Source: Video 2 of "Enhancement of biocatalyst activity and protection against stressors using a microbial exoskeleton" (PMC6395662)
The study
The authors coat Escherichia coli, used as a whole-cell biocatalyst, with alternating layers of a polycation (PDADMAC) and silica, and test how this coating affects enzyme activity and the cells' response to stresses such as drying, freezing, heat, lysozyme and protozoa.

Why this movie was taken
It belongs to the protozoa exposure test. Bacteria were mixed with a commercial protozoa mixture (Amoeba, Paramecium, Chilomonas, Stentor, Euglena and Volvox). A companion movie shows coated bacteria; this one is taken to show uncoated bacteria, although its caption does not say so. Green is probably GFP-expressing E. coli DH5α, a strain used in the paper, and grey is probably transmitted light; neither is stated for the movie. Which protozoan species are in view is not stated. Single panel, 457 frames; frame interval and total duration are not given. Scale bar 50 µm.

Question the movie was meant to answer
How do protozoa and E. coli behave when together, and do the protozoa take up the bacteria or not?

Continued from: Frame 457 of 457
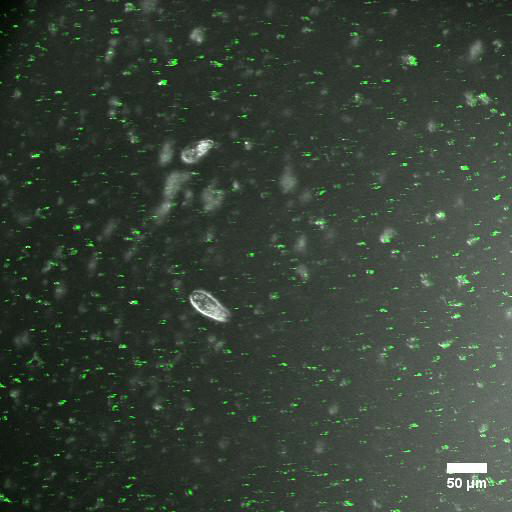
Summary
Small pear-shaped protozoa, probably ciliates, swam among abundant, presumed uncoated and GFP-expressing E. coli. If they feed like other bacteria-eating ciliates, oral cilia should sweep prey into a mouth and acidifying food vacuoles. Neither cilia nor mouth was resolved here. The predators glided, pivoted and met clumps, which mostly stayed outside and fell behind. The pear-shaped cell was partly out of view around frames 96–227, then cruised steadily with no lasting fluorescence inside. The third cell repeatedly showed a compact spot in or on its broad rear (near frames 1–23, 54, 70–84, 116–144 and 160). From about frame 218 a round spot 7–8 µm across travelled with it for about 50 µm beyond the shared drift, until it left view near frame 268. The granular neighbour repeatedly gained and lost fluorescence that kept its place on the rear as the cell swam, then had no patch when sharply focused at frame 457. Prey remained plentiful, drifting together by roughly 100 µm.

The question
The movie answers partly. Clearly, predators and bacteria share the space, meet often and usually separate: the third cell leaves a clump by frame 179, and the pear-shaped cell bypasses another across frames 276–322. It is also well supported that some fluorescent bacteria travel with two predators, best at frames 218–268. Whether they are inside is not settled, because no entry through a mouth is visible. The third cell's round spot, which crossed its rear as it apparently rolled, fits a food vacuole. Much of the granular neighbour's signal juts beyond its outline and looks more like bacteria stuck to the tail. The companion movie gives a useful comparison: most of its similar-looking ciliates carry many bright spots, mainly in the broad half, typically about 150 µm² of strong fluorescence per cell. Here the typical value was zero in two cells and about 30 µm² in the third. Loaded ciliates can thus be seen in this kind of recording, and these cells held little. The companion's title says coated bacteria are protected, yet its ciliates are the loaded ones, so which movie shows coated bacteria needs checking before any effect of the coat is read from the pair.

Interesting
1. Fluorescence recurred at the broad rear of two predators and stayed there while bacteria outside slid backward. It could be food vacuoles rolling through focus, bacteria adhering at one pole, or waste being expelled near the rear. I am confident that it is carried, but not of its cause. Fast 3D imaging with a membrane dye and acid-stable fluorescent prey would separate these.

2. The bacteria drifted almost as one sheet, keeping their arrangement, while blurred aggregates stayed fixed (frames 1–457). The bacteria might be held in a film or at an interface, limiting their capture by feeding currents. The shared drift is clear; the film is a guess, and the fixed aggregates could be debris at another depth. Depth stacks, matrix staining and tracer beads would test this.

3. After frame 250 the pear-shaped cell cruised without an obvious pause, while the granular neighbour turned often. They may differ in species, feeding state or searching behaviour. The contrast is fairly clear but rests on two cells. Tracking many identified, starved and fed cells with a known frame interval would test it.

